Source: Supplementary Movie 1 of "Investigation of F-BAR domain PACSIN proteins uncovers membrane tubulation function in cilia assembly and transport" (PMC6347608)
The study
The authors work in cultured human cells and zebrafish embryos. They ask what PACSIN proteins and their binding partner EHD1, a membrane trafficking regulator, do when cilia are built and maintained. Earlier work placed EHD1 at the ciliary pocket membrane, the membrane around the proximal part of the cilium.

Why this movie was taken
It is part of the live imaging of EHD1 at mature cilia. An RPE-1 cell (human, hTERT-immortalised) expressing GFP-EHD1 was transiently transfected with tRFP-Rab8a, a small GTPase involved in ciliary membrane growth, and serum starved for 24 h so that it would form a cilium. No drug or knockdown is mentioned. Imaging is TIRF, in a single focal plane. Three panels show the same field: left, tRFP-Rab8a in grey; middle, GFP-EHD1 in grey; right, merge with Rab8a red and EHD1 green. There are 16 frames, one per minute for 15 min, with a clock at lower right of the merge. No scale bar is visible in the frames.

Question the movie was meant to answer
How do the EHD1 and Rab8a signals at and around the cilium behave over time, and how do they relate to each other?

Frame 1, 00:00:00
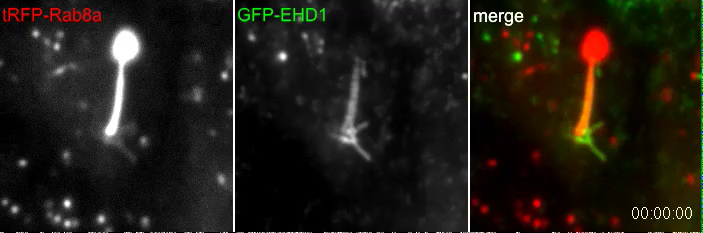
After 24 h without serum, this RPE-1 cell has built a primary cilium, a single microtubule-based projection growing from the mother centriole. In these cells much of the shaft typically sits in the ciliary pocket, an infolding of plasma membrane around it. Rab8a, active when GTP-bound, helps deliver and extend ciliary membrane; EHD1 is a membrane-remodelling ATPase that binds curved membranes and, in earlier work, marks the pocket.

Here tRFP-Rab8a fills the cilium from base to tip and ends in a large, saturated bulb. The bulb is probably surplus membrane at the tip, perhaps promoted by Rab8a overexpression, although the saturation exaggerates its size. GFP-EHD1 runs along the shaft but stops near the neck of the bulb, as expected if it coats a pocket sheath from which the tip emerges, though TIRF cannot separate the sheath from the ciliary membrane inside it. At the base, EHD1 also marks several thin processes, the longest pointing away from the shaft. They are probably membrane tubules continuous with the pocket, and they carry only faint Rab8a. Scattered puncta of each protein, mostly separate, are probably vesicles or endosomes.

The movie will test whether these EHD1 membranes are static or remodel around a mature cilium, and whether Rab8a follows.

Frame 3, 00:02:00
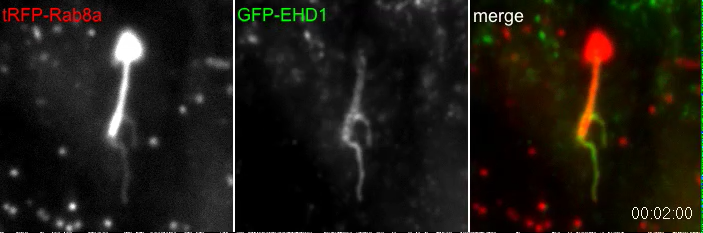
The EHD1 membranes are remodelling within minutes while the cilium itself keeps nearly the same length. The longest tubule at the base first extends and kinks, then straightens beyond the kink and reaches roughly twice its starting length. A shorter process that pointed up alongside the shaft is replaced by a hooked tubule, which leaves the shaft just above the base and curls back. With one frame per minute, I cannot tell whether the same tubule bent over or a new one formed.

Extension with a change of direction suggests that motors pull pocket membrane along microtubules while EHD1 stabilises the curved tube. Some of the apparent growth could be a tubule settling into the TIRF plane.

Faint Rab8a traces both tubules, so they probably carry a little of it, although GFP bleed-through could look the same. Rab8a stays concentrated in the shaft and bulb, and EHD1 still stops near the neck, so the two proteins keep distinct distributions despite this remodelling.

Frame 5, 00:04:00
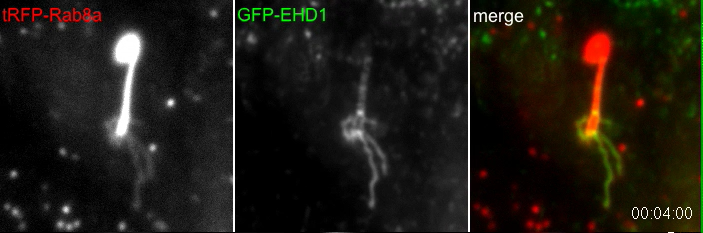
The pocket membrane is becoming more elaborate at the cilium's base, while the cilium stays nearly the same length. At 3 min the long EHD1 tubule buckles into an S-bend, its tip drawing nearer the base; by 4 min it has straightened, swung sideways and reached slightly farther. The tube was therefore probably slack and being repositioned, perhaps by motors pulling at its tip or sides. The hooked tubule gives way to a straighter, longer one, now rooted near the base; its root may have slid down the shaft, or it may be new.

By 4 min, EHD1 also marks a loop and a short side branch around the base, with a bright spot on the shaft where they seem to join. Membrane may be shifting there from the dimmer EHD1 sheath, although a focus change could contribute.

Faint Rab8a accompanies the tubules and loop. Comparably bright EHD1 puncta elsewhere lack it, which makes bleed-through less likely.

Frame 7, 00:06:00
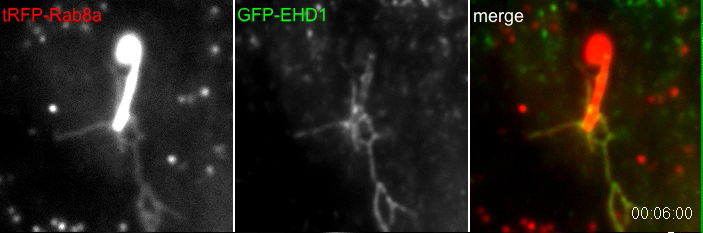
The pocket-associated membrane is changing from separate tubules into a branched network, while the cilium's length and bulb change little. By 5 min the two EHD1 tubules share a forked stem near the base, and both reach farther out. By 6 min a single stem leads to a fork much farther from the base, with limbs that seem to meet again near the edge of view, and a small closed ring sits beside the base. Neighbouring tubes may have fused or zipped together, or a junction may have slid outward; TIRF cannot distinguish joined tubes from crossed ones.

The loop seen at 4 min has opened. A short process beside the shaft lengthens along it, and within one minute a new tubule about half the cilium's length appears on the opposite side of the base. Such fast, multidirectional growth fits motors, perhaps kinesins, pulling along microtubules that radiate from the centriole region.

Rab8a marks the new tubule and the branches, probably because they share membrane with the pocket. The shaft's Rab8a signal also broadens, its saturated width roughly doubling, although EHD1 still lines the distal shaft. Extra Rab8a or membrane could do this, but the background also rises slightly, so the cell may simply lie closer to the coverslip.

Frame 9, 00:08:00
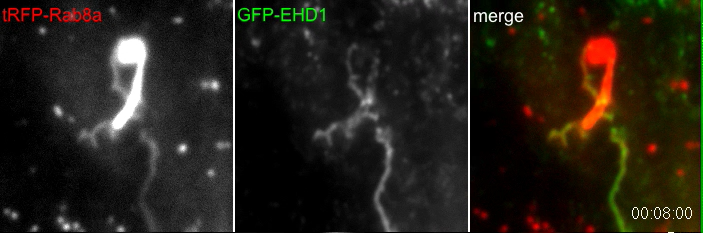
The pocket-associated network appears to break: the long tubule comes away from the base. At 7 min the ring beside the base has gone, and a thin, beaded stretch of EHD1 links the base to a bowed tubule. By 8 min both proteins show a gap there, and the tubule's near end is knobbly and curled. This looks like fission of a stretched neck. EHD1 has been linked to scission elsewhere, but pulling alone could snap the neck, or the link may have left the TIRF plane. The freed tubule keeps Rab8a as well as EHD1, and its distant fork is no longer in view.

On the opposite side, the newer tubule lengthens until 7 min, then shortens by roughly half into a crooked, branched stub, as if a motor had let go. The process beside the shaft reaches up around the bulb.

The cilium keeps its length and Rab8a but bows above its base by 8 min, perhaps because forces from the attached membranes changed.

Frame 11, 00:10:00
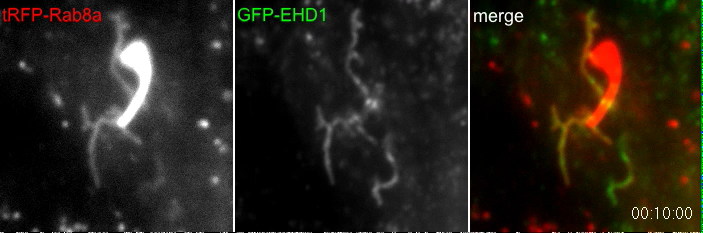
The detached tubule now behaves as a separate compartment, which strengthens the case for fission. By 9 min it has drawn its far end back into view and crumpled into a zigzag, and by 10 min it is a slack curve. Its Rab8a falls by about half and its EHD1 by about a third, while the attached tubules carry more Rab8a relative to EHD1. Rab8a may be leaving once cut off from the pocket, but the difference is still modest and Rab8a also thinned on the retracting attached stub at 9 min.

The pocket-attached membrane regrows. The process beside the shaft extends past the bulb, the stub opposite forks and sends out a long limb by 10 min, and a short new tubule leaves the base toward the freed one without visibly joining it.

EHD1 has been fading from the distal shaft since the start. By 10 min little is left there, and bright spots sit nearer the base. Rab8a now widens at the distal shaft, so that the bulb's neck is lost, and the cilium looks about 7% shorter than at 8 min. The pocket sheath may have receded, letting ciliary membrane spread down from the bulb, although saturation or tilt could mimic both changes.

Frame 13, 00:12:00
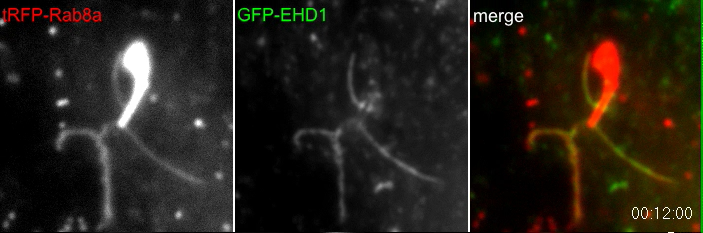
The pocket-attached membrane is still regrowing fast, one tubule at a time. The short tubule that pointed toward the freed piece first shrinks slightly, then by 12 min shoots out more than fourfold to slightly over the cilium's length. The freed piece still lies separate below it, so this is new extension, not reattachment. Roughly a cilium length in a minute, probably a few micrometres, is easy for a motor pulling on a microtubule. On the opposite side, the long limb grows by about half but is slack and knobbly at 11 min. At 12 it is straight with the same contour length, so slack was pulled taut rather than new tube added. Its shorter fork grows into a hooked arm. The process beside the shaft retracts from past the bulb, appears doubled at 11 min, then is single and curved.

Rab8a nearly doubles relative to EHD1 on the long limb, but thins on the tubule that shoots out, perhaps because its membrane was stretched over a greater length. The freed tubule has contracted to a stub by 11 min that keeps EHD1 but has almost no detectable Rab8a, supporting Rab8a loss after separation.

EHD1 stays sparse on the distal shaft. The cilium's visible length is now about a sixth less than at the start, by shortening or by tilting out of the focal plane.

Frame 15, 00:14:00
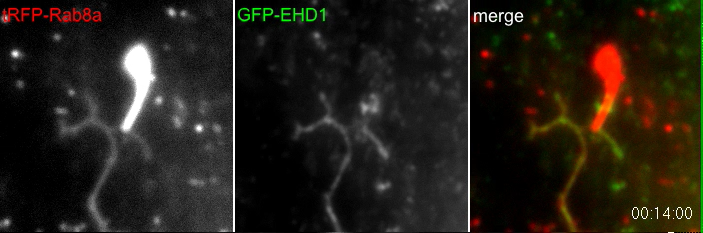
Some pocket-attached tubules are now retracting, while the branched network beside the base shifts and its link to the base thins. The tubule that shot out by 12 min shortens through 13 to about a third of its length at 14. The process beside the shaft also shortens, then disappears as EHD1 gathers into a compact bright patch on the shaft, perhaps because its membrane was drawn back into the pocket. Motors letting go under membrane tension would explain both retractions.

The EHD1 stem joining the network to the base is no longer distinct at 13 min, and a short branch now points away from the junction. That branch could be a released stem or new growth. By 14 min it is longer, and the long limb reaches out of view and bends sharply, so motors probably still pull on the network. Faint Rab8a remains between the network and the base in both frames, close to the glare of the saturated cilium, so a thin neck may persist and fission is unresolved.

Rab8a dims relative to EHD1 on the network and more strongly on the retracting, apparently attached tubule. Retraction itself may therefore go with Rab8a loss, so separation alone may not explain it. The cilium's length and its Rab8a hold steady over these two minutes.

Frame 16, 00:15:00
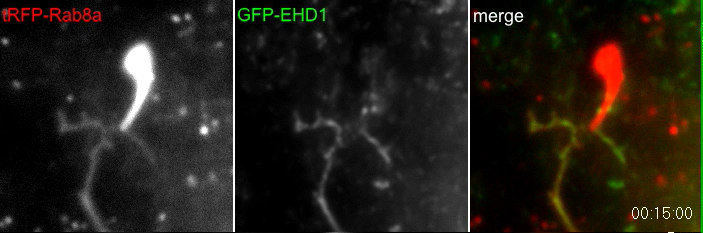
The network beside the base probably still connects to the pocket: as its near limb moves away from the cilium, a faint Rab8a bridge stands out between it and the base. The bridge is about as strong as the trace in the gap at 13 and 14 min, so a thin neck poor in EHD1 may have persisted throughout, although a new contact or overlap is possible. The smooth arch has become a sharp kink with a small knob where the limbs meet, and its upward branch has shortened to a nub, suggesting a shift in the pulling forces.

The tubule on the opposite side has stopped retracting and is straight and slightly longer, but carries the least Rab8a relative to EHD1 of the attached tubules. The compact EHD1 patch has broken into a few dimmer spots at about the same level of the shaft, so that membrane or its coat is still being redistributed.

The separate stub still carries EHD1 with almost no Rab8a. Over 15 min, then, EHD1-coated membrane at the base remodels continually and Rab8a enters much of it, while most Rab8a stays in the cilium. The cilium bends and its visible length falls by about a sixth, which could be modest shortening or tilt, but it does not disassemble.

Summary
This serum-starved RPE-1 cell keeps a Rab8a-rich cilium, whose visible length falls by about a sixth as it bends, while EHD1-coated membrane at its base remodels within minutes. EHD1 probably coats the ciliary pocket, and motors probably draw tubules from it along microtubules, though neither the pocket membrane nor the microtubules are labelled. The study's electron microscopy of another GFP-EHD1 cell, starved for 3 h, shows such a tubule continuous with the pocket. At 0 min EHD1 lines the shaft up to the bulb's neck and marks short processes at the base. These lengthen and form loops by 4 min and a branched network by 6 min. By 8 min a long tubule appears to detach; it then crumples into a stub. Attached tubules regrow, one reaching slightly over the cilium's length by 12 min, then shortening to about a third by 14 min. The link to a second network thins at 13–14 min, but faint Rab8a in the gap leaves separation unresolved. EHD1 fades gradually from the distal shaft and is sparse there from about 10 min, while Rab8a still fills the cilium.

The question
The movie answers partly. Rab8a stays concentrated in the cilium and its bulb, whereas EHD1 occupies the shaft, probably its pocket sheath, and dynamic tubules at the base (0, 4 and 8 min). The signals overlap on the shaft, and Rab8a enters many EHD1 tubules (8 and 12 min), so they share membrane without sharing one distribution. EHD1 puncta without Rab8a argue against bleed-through. The proteins can also diverge: EHD1 leaves the distal shaft while Rab8a remains, and the detached stub keeps EHD1 but almost no Rab8a (12 and 15 min). One overexpressing cell, one focal plane and one-minute sampling cannot establish membrane continuity, the direction of Rab8a movement, or whether EHD1 causes the remodelling.

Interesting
First, the Rab8a-to-EHD1 ratio follows what a tubule is doing. It is highest on new tubules, falls as attached ones retract (6–9 and 12–15 min) and is lowest on the detached stub. Rab8a may load early and leave as a tubule ages, with separation cutting off its supply; EHD1 is needed for Rab8a on long tubules in RPE cells [PMC11980590]. Confidence is moderate for the pattern, low for the cause. Photobleaching Rab8a on growing, retracting and detached tubules, with activation-locked mutants, would test this.

Second, Rab8a broadens along the shaft by 6 min, while EHD1 still lines the distal part, and the bulb's neck is lost at about 10 min, when little EHD1 remains there. A receding pocket sheath might release ciliary membrane at the neck, but it cannot easily explain the earlier broadening. Confidence is low, given saturation, possible tilt and the apparent shortening. Unsaturated 3D super-resolution imaging or correlative electron microscopy, with a separate pocket marker, could decide.

Third, tubules repeatedly extend, slacken and shorten, and one appears to break. Motor pulling against membrane tension could explain this; the kinesin KIF13A regulates tubule length at recycling endosomes [PMC9081326]. Actin may also restrain tubules, since depolymerising it promotes Rab8a tubules in RPE cells [PMC11980590]. EHD1 can cut thin membrane tubes in vitro [PMC6281616]. Confidence is moderate for pulling, lower for fission. Faster volumetric imaging with labelled microtubules, motor inhibition and ATPase-defective EHD1 would separate pulling from scission and from focus changes.

